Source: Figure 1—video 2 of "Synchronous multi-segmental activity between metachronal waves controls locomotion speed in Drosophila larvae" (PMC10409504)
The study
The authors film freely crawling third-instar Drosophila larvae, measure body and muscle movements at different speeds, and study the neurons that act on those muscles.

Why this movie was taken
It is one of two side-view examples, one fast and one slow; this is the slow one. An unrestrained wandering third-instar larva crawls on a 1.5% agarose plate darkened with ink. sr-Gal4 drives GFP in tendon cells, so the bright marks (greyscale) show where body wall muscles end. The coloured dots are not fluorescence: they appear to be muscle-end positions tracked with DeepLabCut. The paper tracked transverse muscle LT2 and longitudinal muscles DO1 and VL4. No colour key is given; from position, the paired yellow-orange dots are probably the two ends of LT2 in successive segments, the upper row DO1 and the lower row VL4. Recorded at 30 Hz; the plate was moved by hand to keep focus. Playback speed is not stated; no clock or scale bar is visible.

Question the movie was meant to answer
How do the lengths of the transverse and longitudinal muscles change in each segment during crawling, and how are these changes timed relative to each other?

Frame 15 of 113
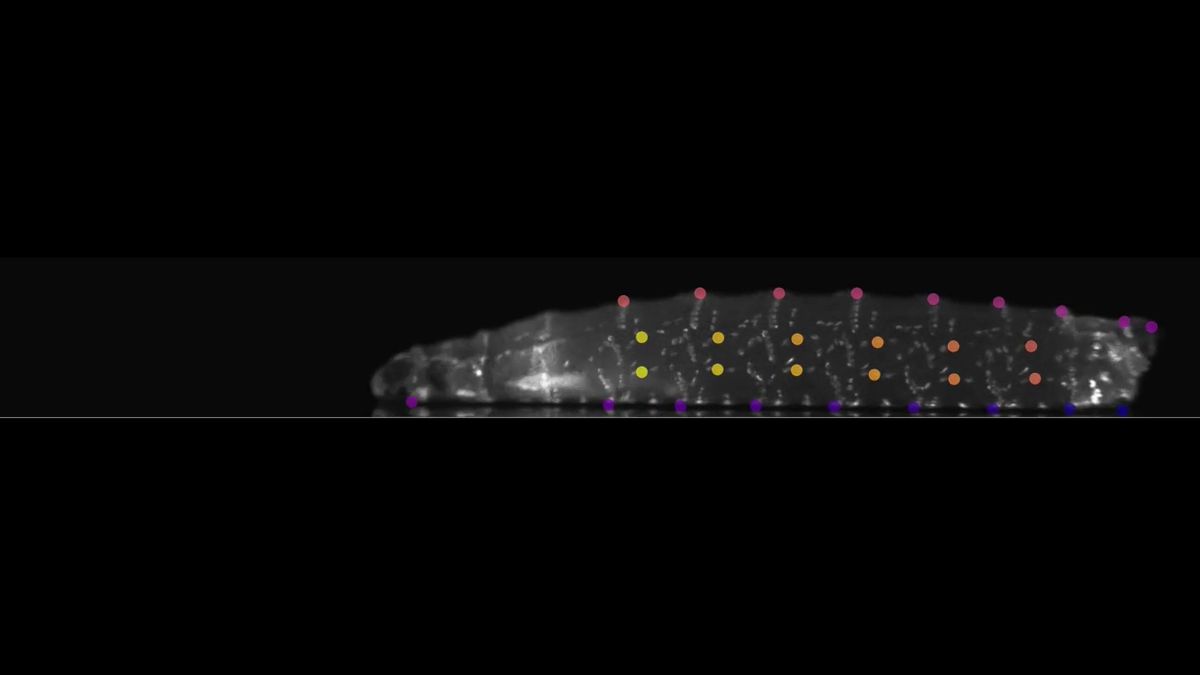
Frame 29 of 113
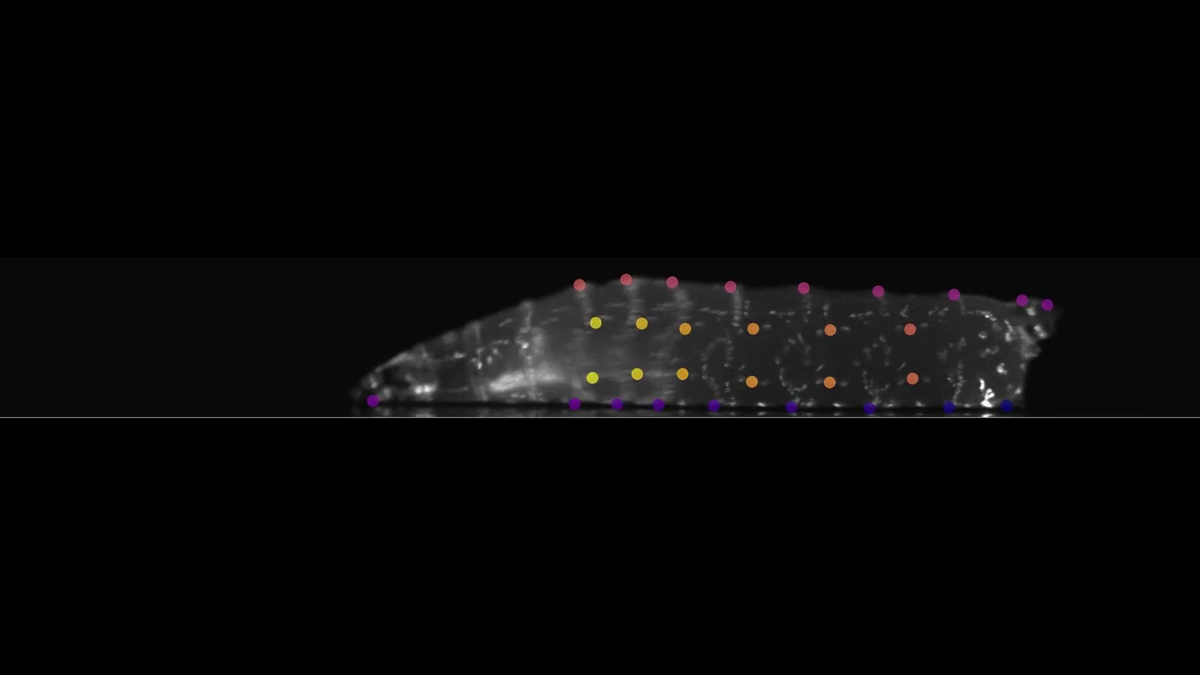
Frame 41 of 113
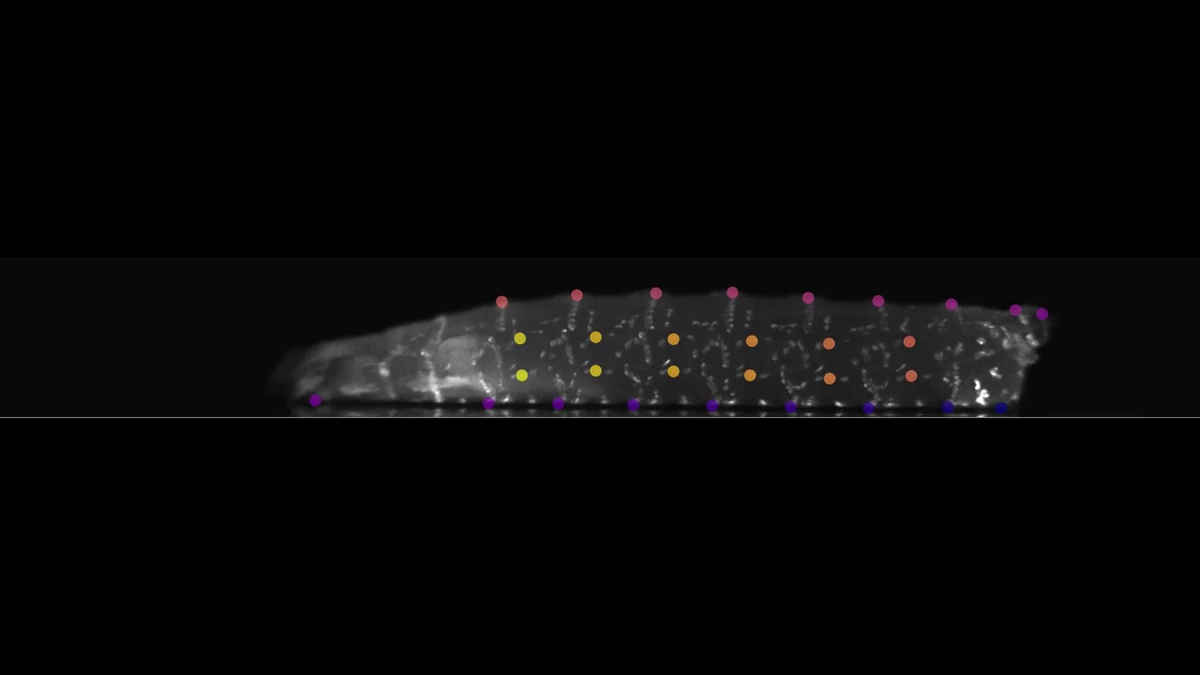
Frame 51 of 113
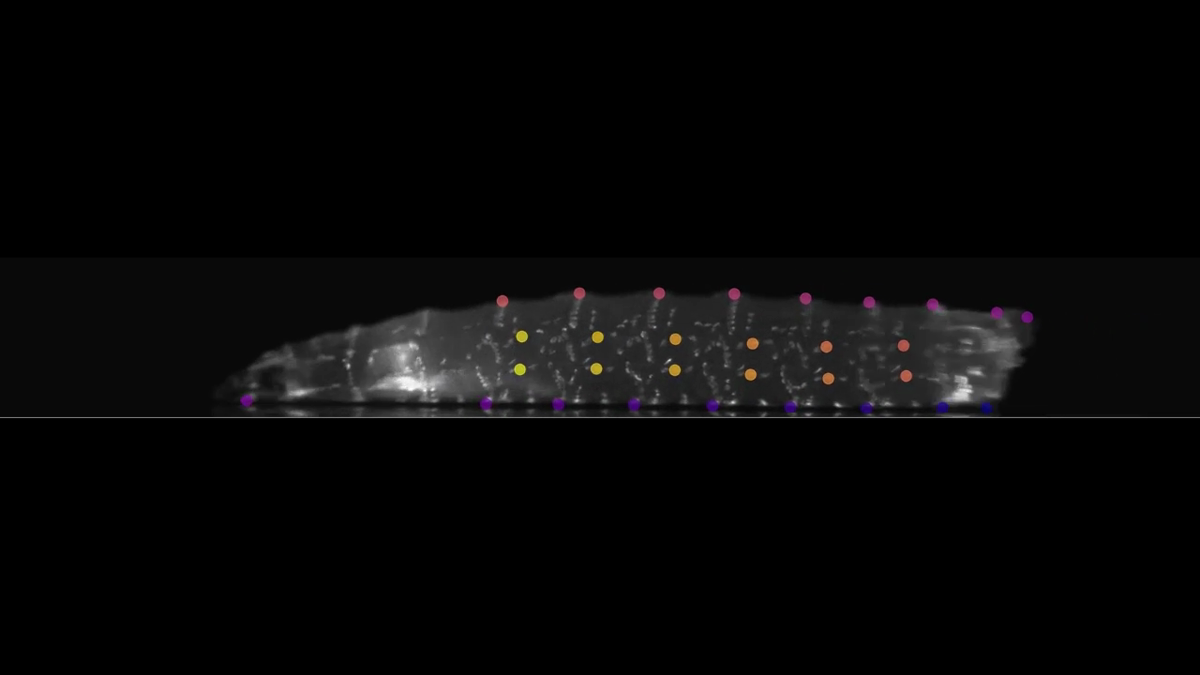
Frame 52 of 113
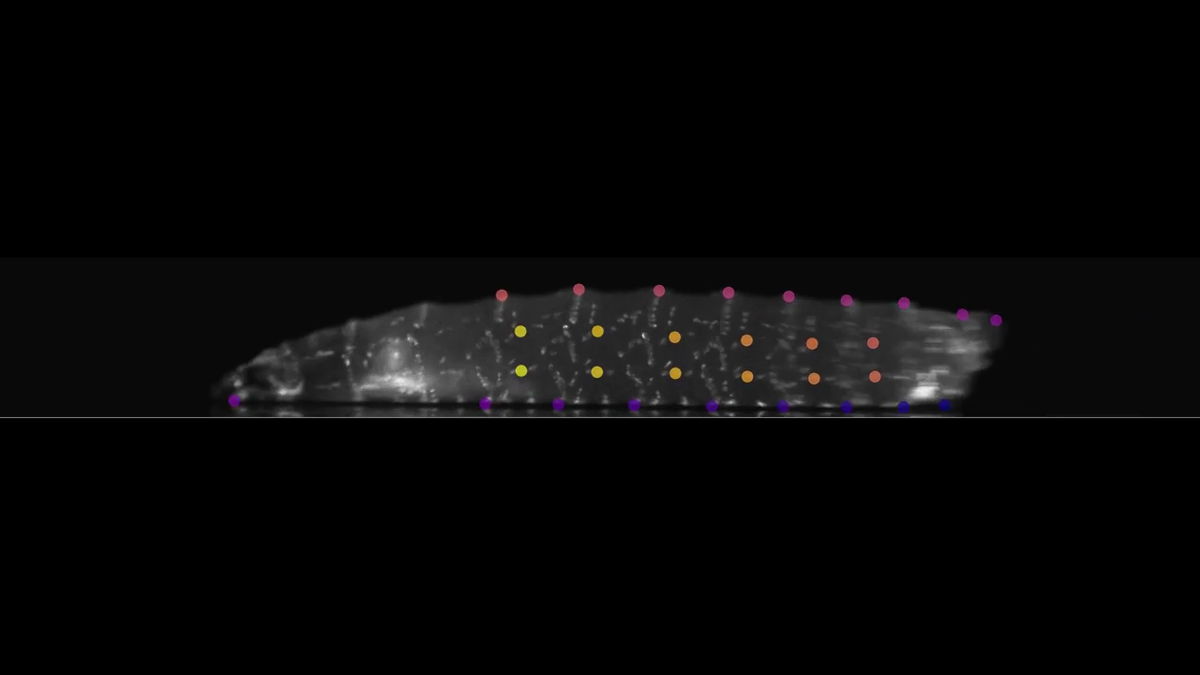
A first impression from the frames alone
The head reach is a two-step lunge with a nearly fixed pause, and its second step is not tied to one stage of the tail pull. Seen: the tracked head point advances by about one segment and stops around frames 13, 45 and 76. It stalls or slips back by a few percent of a segment (frames 13-16, 45-48, 76-79), then advances again by about 0.4-0.6 segment (frames 16-23, 48-52, 79-85). The pause lasts only a few frames each time. The second step falls during the strong tail pull in the first cycle, at the onset of tail shortening in the second, and before the strong pull in the third. My earlier note read the first case as fluid push from the tail; the similar step without a strong pull in the third cycle weakens that reading. Inference: the second step may be a built-in part of a head motor programme (strike, test grip, strike again) that sometimes coincides with the tail pull. The fourth reach is long by frame 111 and may lack the pause. Established: head and tail motion are often described as piston-coupled in larval crawling, so a head step with its own timing would refine that view.

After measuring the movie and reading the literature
Maggot mouth moves twice per step when slow
In three of three complete cycles of one slowly crawling fly larva, the mouth reached forward, slipped slightly back for about a tenth of a second while the snout and a front body segment kept moving, then stepped forward again; this was not seen in the two usable cycles of a second, faster larva.

The cause of this movement is untested: nothing here records muscles, grip or neurons, and there are only three complete cycles from one slow larva.

A crawling fly larva throws its head forward, pulls up its tail, then sends a wave along its body. The start is often modelled as a piston, with head and tail moving together. I asked whether the slow head reach has two steps, and whether the second needs the tail.

In 3 of 3 cycles the mouth point lunges about a segment, slips back 4-13 px over 2-4 frames, then advances another 0.5-0.6 segment. Abdominal anchors stay still, and a bright bar tracked without the overlaid dot shows the stall too, least reliably in cycle 1.

It is not a pause of the whole head. While the mouth retreats, the snout outline advances 11-16 px and a T2-like band 14-17 px. Frames show the snout lobe swelling ahead of the stalled mouth parts.

The strong tail pull follows the mouth turn by 2, 5 and 6 frames, so that lag is not fixed. But slow tail creep resumes after 1, 1 and 3 frames, which speaks against full independence. Only cycle 3 shows most of the step done before either tail point moves by a pixel. External tail pull is therefore not needed in that cycle; a hidden gut push is not excluded.

The T2-like band lands 0-1 frame before the mouth turns in 3 of 3 cycles, and this holds for three template sizes. I noticed this in the same cycles, so it is not an independent test. The T3 ridge gives no consistent order, and time since the first step (2, 4, 3 frames) predicts almost as well. My best reading is a final placing step of T1 and mouth after T2; a built-in head programme remains possible.

The fast larva shows no slip-back in 2 of 2 usable cycles. Its mouth advances throughout T2 movement, so T2 landing is no general requirement; 14-38 px of advance remain afterwards. It is a different animal, so speed and individual cannot be separated. The fourth slow reach cannot be judged because the film ends.

The paper's Figure 1 and supplement plot muscle lengths and phase durations, not head motion; its Discussion only speculates that the two ends may move separately. Papers opened model head and tail as coupled, show sequential segment movement, or omit the head. I found no report of this split step, but Heckscher 2012 and Berrigan and Pepin 1995 could not be read. It is a modest lead.

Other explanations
1. Built-in strike, pause, strike head programme (first reader's idea), about 20%. For: stall 2-4 frames, variable lag to the strong pull. Against: no stall in 2 of 2 fast cycles. T2 landing predicts slightly better (0-1 frame scatter against 2, 4, 3), a difference close to frame error, so it is not excluded.

2. Fluid or gut push linked to the tail (piston), about 17% as main cause. For: step overlaps strong pull in cycle 1; tail creep resumes within 1 frame of the turn in 2 of 3 cycles; fast head extension coincides with tail movement. Against: in cycle 3 most of the step precedes visible tail motion, and in cycles 2 and 3 most precedes the strong pull. The gut is not seen, so an earlier internal push is possible.

3. Mouth hook slip on agarose, about 8%. For: backward slip. Against: it occurs in every cycle together with a change of head shape; hooks not resolved.

4. Artefact (dot switching landmark, defocus, plate movement, dropped frame), about 5%. Against: bar tracking without the dot, still anchors. 'Pause of the head' is nevertheless a landmark effect.

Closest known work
Nearest opened: PMC4959844 (passages), a crawling model that ties head to tail with a rigid rod for the visceral piston phase, citing Heckscher 2012 and Simon 2010. It says head could not be separated from T1 and that head motion might be partly active. Same phase; what is left as new is the split mouth step with a slip-back and its timing to a T2-like band.
PMC9199175 (passages): T2-A8 boundaries move in back-to-front sequence; head and tail given equal speed in the model. Mouth not tracked.
PMC11265794 (passages): back-to-front rolling and planting of denticle feet, including thorax; mouth hooks not mapped well.
PMC3616270 (passages): head and thorax move differently from abdomen; left out.
PMC3156121 (passages): T1-T3 measured, mouth segment not separable.
PMC4637366 (passages): fictive activity, T1 not analysed.
Heckscher 2012 and Berrigan and Pepin 1995, cited there, were not available and may describe mouth-hook movements.

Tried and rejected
Whole-head pause: rejected, snout and T2 move on. Dot artefact: rejected by bar tracking (cycle 1 weak). Plate motion: rejected by anchors. Fixed lag to strong tail pull: rejected for these cycles; fixed lag to tail creep is not rejected. T3-T2-mouth order: not supported, T3 landing inconsistent. Missing pause in fourth reach: untestable. Needed but impossible here: many cycles at over 100 Hz, prediction from T2 landing against time and tail in unseen cycles, and silencing of head or thoracic motor neurons. Threshold 36 for snout gave jumps from dim edges; several thresholds used. Dots lost in later fast cycles.

